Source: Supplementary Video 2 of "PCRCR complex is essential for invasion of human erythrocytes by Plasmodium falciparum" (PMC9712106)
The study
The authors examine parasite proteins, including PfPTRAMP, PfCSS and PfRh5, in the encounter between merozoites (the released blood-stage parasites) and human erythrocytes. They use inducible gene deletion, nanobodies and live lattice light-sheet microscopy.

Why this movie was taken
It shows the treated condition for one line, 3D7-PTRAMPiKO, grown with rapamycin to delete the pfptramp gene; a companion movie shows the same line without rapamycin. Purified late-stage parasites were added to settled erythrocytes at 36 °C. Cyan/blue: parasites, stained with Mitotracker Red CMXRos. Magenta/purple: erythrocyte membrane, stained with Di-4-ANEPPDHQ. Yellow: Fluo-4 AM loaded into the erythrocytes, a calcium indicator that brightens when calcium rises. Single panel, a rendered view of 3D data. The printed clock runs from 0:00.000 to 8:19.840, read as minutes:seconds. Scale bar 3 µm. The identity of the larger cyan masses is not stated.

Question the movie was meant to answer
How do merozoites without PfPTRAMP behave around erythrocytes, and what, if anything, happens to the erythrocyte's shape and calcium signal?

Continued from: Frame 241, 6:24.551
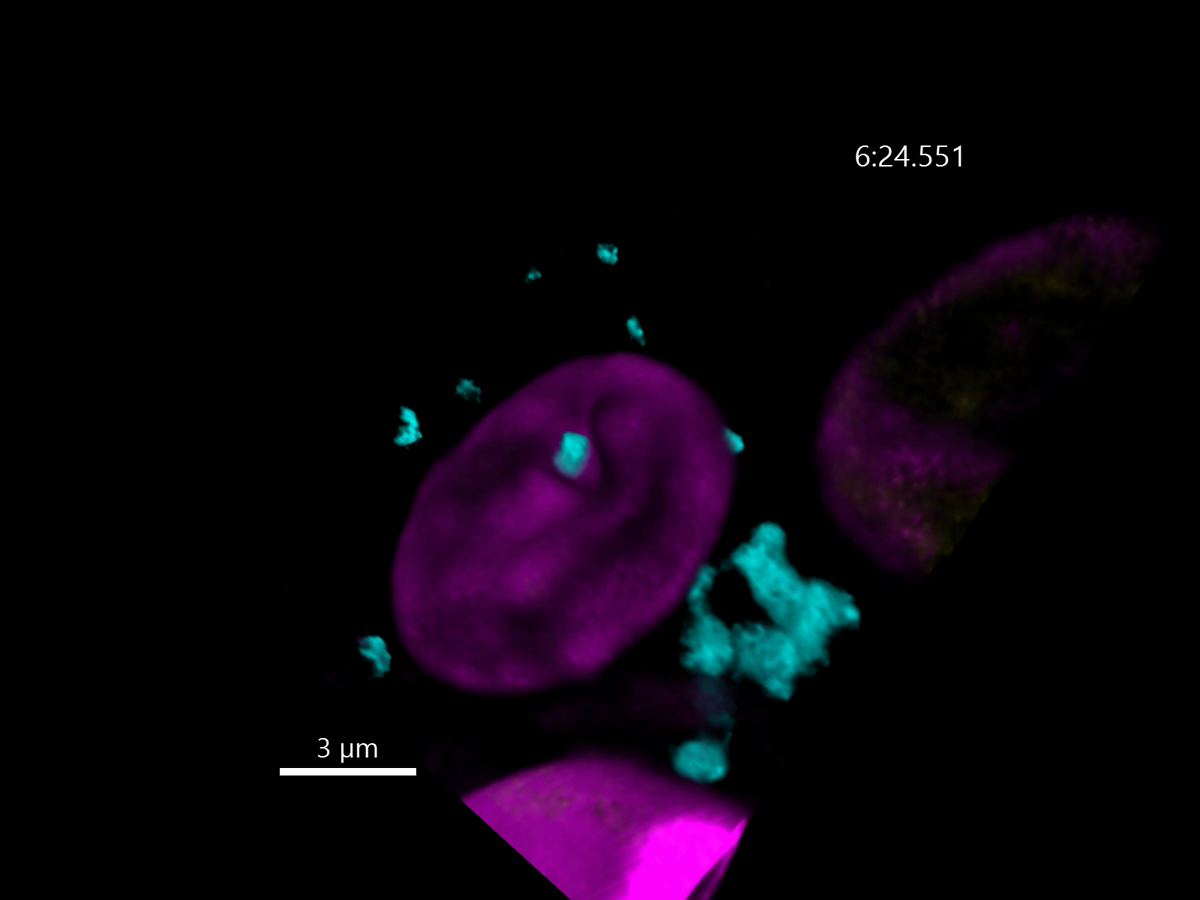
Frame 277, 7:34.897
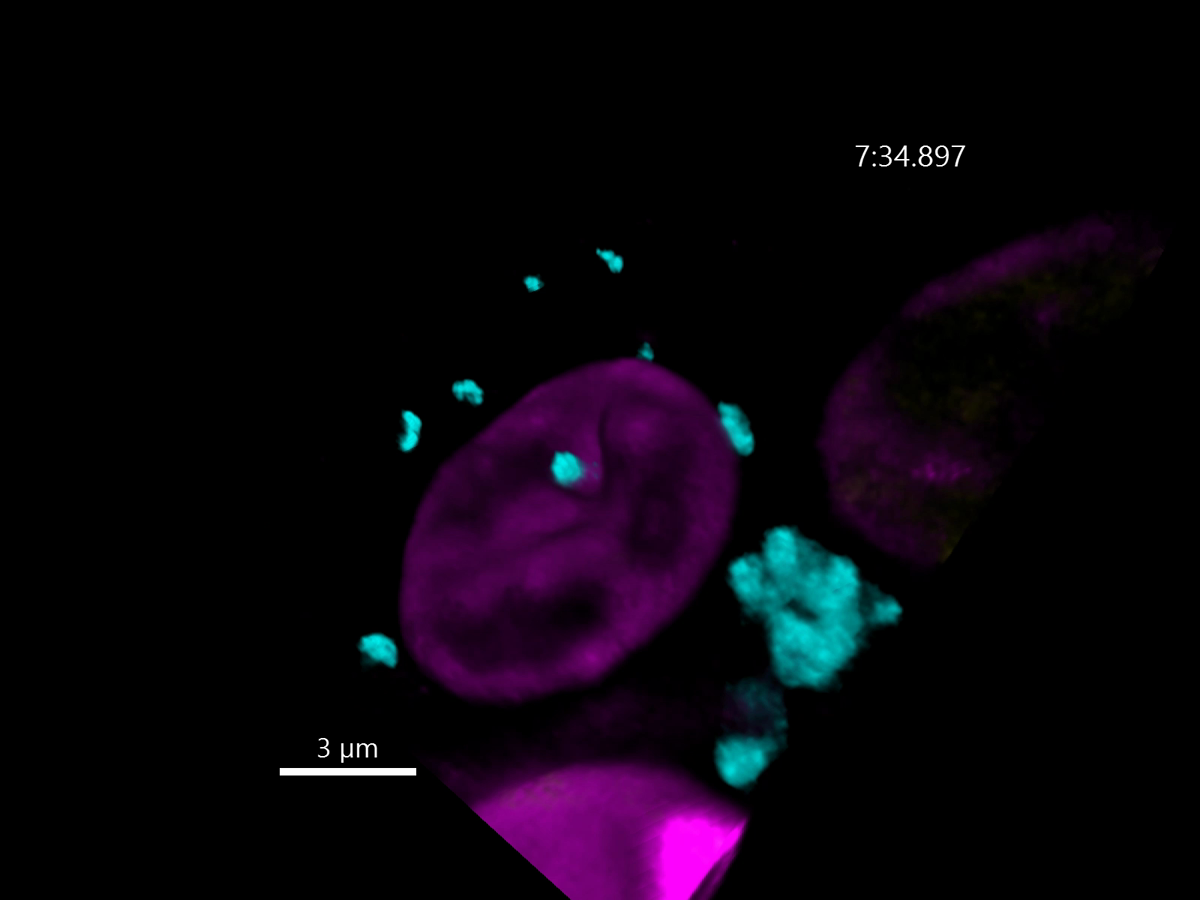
The merozoite is still stalled on the outside of the erythrocyte, more than seven minutes after it first deformed the cell. The crease hooks beside it in most volumes, while furrows and hollows below come and go and are deepest at about 7:29-7:34, with the outline still oval. Such changes have tracked the apparent size of free neighbouring parasites through much of the movie, so sampling depth probably contributes as much as new buckling. The parasite's signal shrinks to a trace in single volumes at 6:51 and 7:01 and returns each time at the same spot, so continued adhesion is likely and entry is not shown. The smooth folds are not echinocytic spikes, and Fluo-4 does not rise here, so a block after deformation but before the PfRh5-associated step still fits.

In the dim erythrocyte beyond the larger mass, Fluo-4 roughly doubles at about 6:50-7:10, then eases but stays raised, without spikes or a visible attached parasite.

The faint stain beneath the main erythrocyte at 6:36 is followed by a body just outside its lower edge at 6:48 and 6:59. A parasite may have slipped out from below, supporting an external position.

The larger mass closes its loop into a compact form by 7:34, without visible release.

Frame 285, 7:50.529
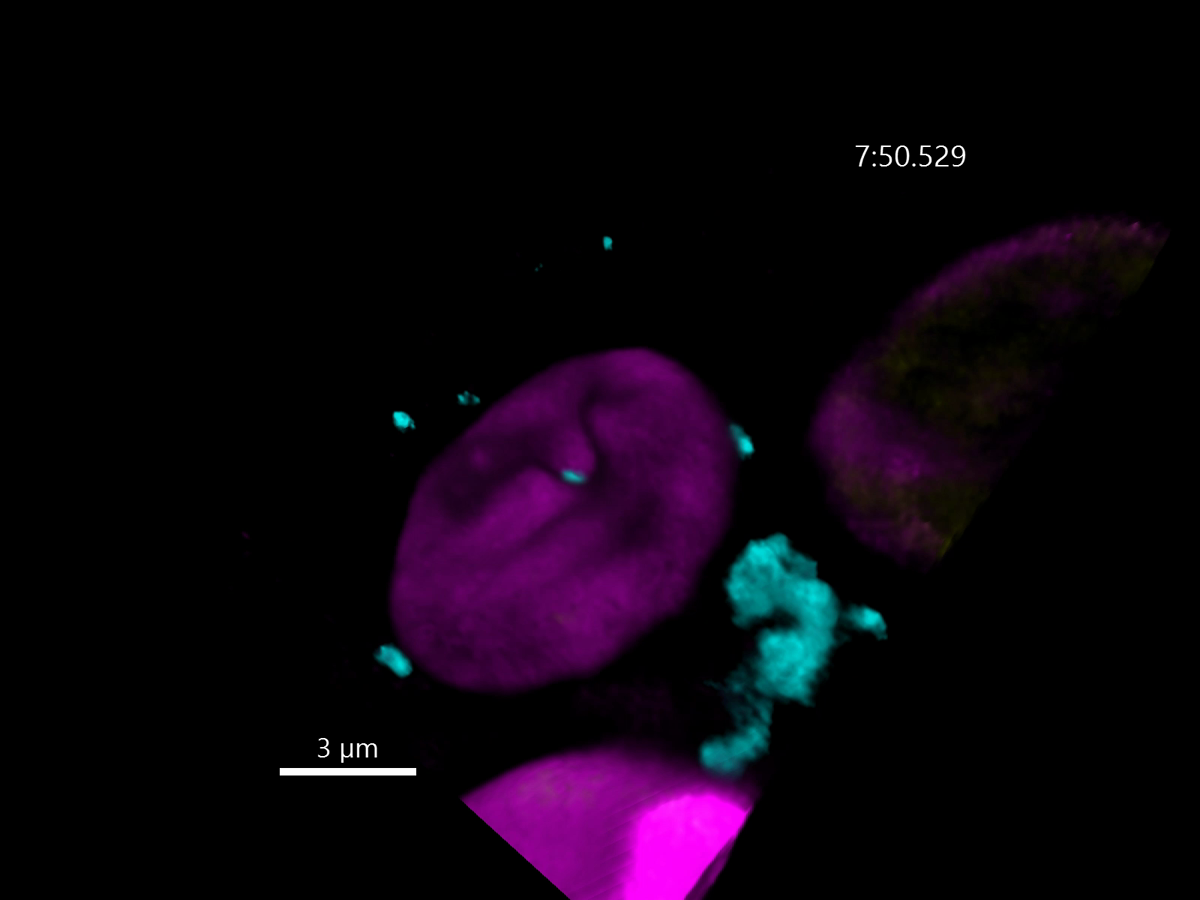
The merozoite remains stalled at its fold, still without evidence of entry. The broad hollows lower on the cell even out by 7:44. The crease beside the parasite then looks sharper, and by 7:50 it hooks around it, with a ridge running away below. The contact fold is thus the part of the deformation that lasts. A tethered merozoite tugging on the membrane could sharpen it, but the hook has been present for minutes, and the simultaneous loss of the hollows probably reflects a shift in the depth sampled.

The merozoite's Mitotracker signal is full at 7:40 and narrows to a sliver at the hook's tip at 7:50, for one volume so far. The most distant parasites also shrink at 7:50, so sampling probably contributes, along with covering by the fold. Earlier losses like this reversed. Fluo-4 stays flat in this erythrocyte and no spikes form, so the block before the PfRh5-associated step still fits; the dim erythrocyte beyond the larger mass stays raised in Fluo-4, so a sustained rise can be seen at this display setting.

The larger mass reopens from its compact form into a hook, its lower lobe linked by a changing strand. It looks pliable, but releases no visible merozoites.

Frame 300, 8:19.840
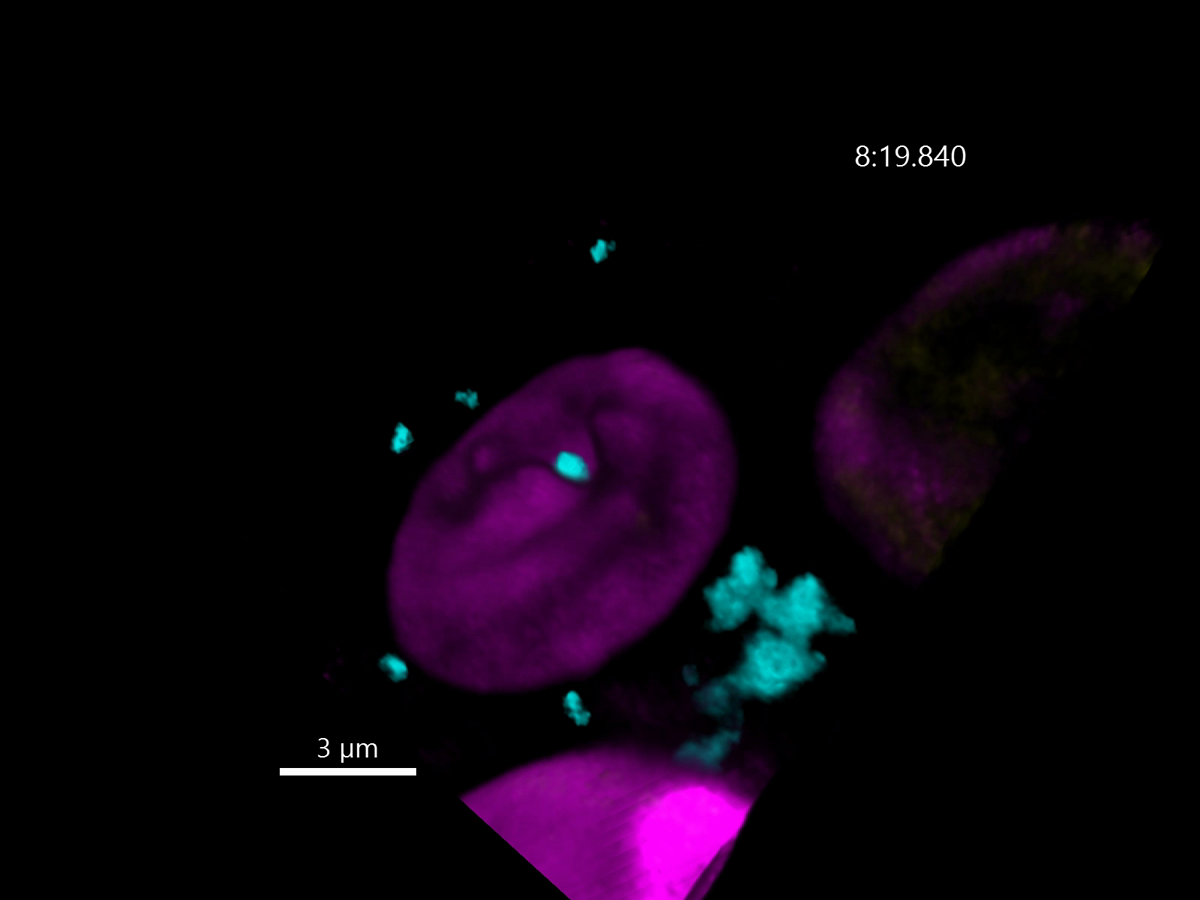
The movie ends with the merozoite still outside the erythrocyte, about eight minutes after first deforming it. Its Mitotracker signal recovers by 7:54, stretches upright at 8:00, narrows at 8:10, dims at 8:17 and is full by 8:19, so the loss at 7:50 was not entry. Since 0:33 it has wandered only about 0.1 µm around one spot, as a tethered parasite would. The hooked crease is still there at 8:19, so the membrane stays bent at the contact.

No Fluo-4 rise or spikes follow in this erythrocyte. Together this fits a merozoite without PfPTRAMP that can attach and deform its host but stalls before the PfRh5-associated calcium step and junction. In other work, merozoites blocked at PfRh5-basigin binding also deformed erythrocytes and stayed attached to the end of filming (PMC4344246). Here it rests on one cell: deletion in this parasite is assumed, and baseline Fluo-4 is so faint that a weak signal could be missed. The dim erythrocyte beyond the larger mass ends with its Fluo-4 still raised, but without a visible parasite on it or any spikes.

Other parasites come and go around the rim without denting it. The larger mass's lower lobe looks detached at 8:06 but is faintly bridged again by 8:19, with no visible merozoite release.

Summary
In wild-type invasion, known from other work, a merozoite grips and deforms the erythrocyte. PfRh5 then engages basigin, a step linked to a point-like calcium signal, before a junction forms and the parasite enters. The erythrocyte often turns spiky afterwards (PMC4344246).

Here, Mitotracker-stained bodies, probably newly released merozoites, begin as a loose group (0:00) and scatter by 0:06. Most contacts around the main erythrocyte are brief or uncertain. From about 0:17 to 0:28 one parasite folds the membrane, which bulges and then partly relaxes. That parasite stays at the same spot, within about 0.1 µm, until 8:19, about eight minutes. A hooked crease persists beside it. Broader furrows come and go, but they tend to follow the apparent size of free neighbouring parasites, so much of this is probably shifting depth sampling. The parasite's signal drops to a trace in single volumes (3:48, 7:01) but always recovers. The main erythrocyte shows no visible entry, no local or cell-wide Fluo-4 rise and no spikes. A different, partly imaged erythrocyte does brighten in Fluo-4 from about 5:45 to the end.

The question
This movie answers the question partly. Assuming its gene was deleted, one merozoite can attach and deform an erythrocyte (0:17-0:28), yet it remains apparently external at 8:19, with no calcium signal at the contact and no echinocytosis. In the companion movie without rapamycin, bright Fluo-4 points appear at merozoite contacts at about 0:17 and 0:49, a parasite body is then seen dimmed within the erythrocyte's outline, and erythrocytes become spiky by about 1:28; nothing comparable occurs on the main erythrocyte here. The pattern fits a stall after deformation and at or before the PfRh5-associated step. Later work places PfPTRAMP in a complex with PfRh5 and reports deformation without entry when any member is deleted (PMC12916814); antibodies that block basigin likewise leave merozoites attached but outside (PMC4344246). The movie alone does not show where PfPTRAMP acts or that its loss caused the stall: wild-type merozoites also fail sometimes, only one sustained encounter is seen, and deletion in this parasite is unverified. Volumes are 2.8 s apart and the Fluo-4 display dims during the first ten seconds, so a weak or very brief signal could be missed. Counts over many encounters are needed.

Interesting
1. The contact fold lasts eight minutes. The parasite may keep pulling, or adhesion alone may hold a softened membrane in a buckle. Persistence is clear; active pulling is not, because apparent refolding follows sampling depth. Adding cytochalasin D after attachment, or detaching the parasite, while measuring membrane curvature in 3D would test this.

2. The dim erythrocyte beyond the larger mass starts without visible Fluo-4, rises from about 5:45, climbs steeply by 6:16 and stays raised to 8:19, while the main erythrocyte stays flat. The rise is cell-wide, with no parasite visibly attached and no spikes. The rise is clear; its cause is not. It could be calcium leak, light damage or a parasite outside the volume. Whole-cell imaging, calcium-free medium and parasite-free illumination controls would separate these.

3. The larger Mitotracker-stained mass reversibly opens, closes and extends arms, and its stained area falls by about half by the end, without visible merozoite release. It could be schizont material or a contaminating motile blood cell; fading stain or drift out of depth may explain the shrinkage. The remodelling is clear; identity is unknown. DNA and parasite-membrane labels plus a CD45 or platelet marker would identify it.

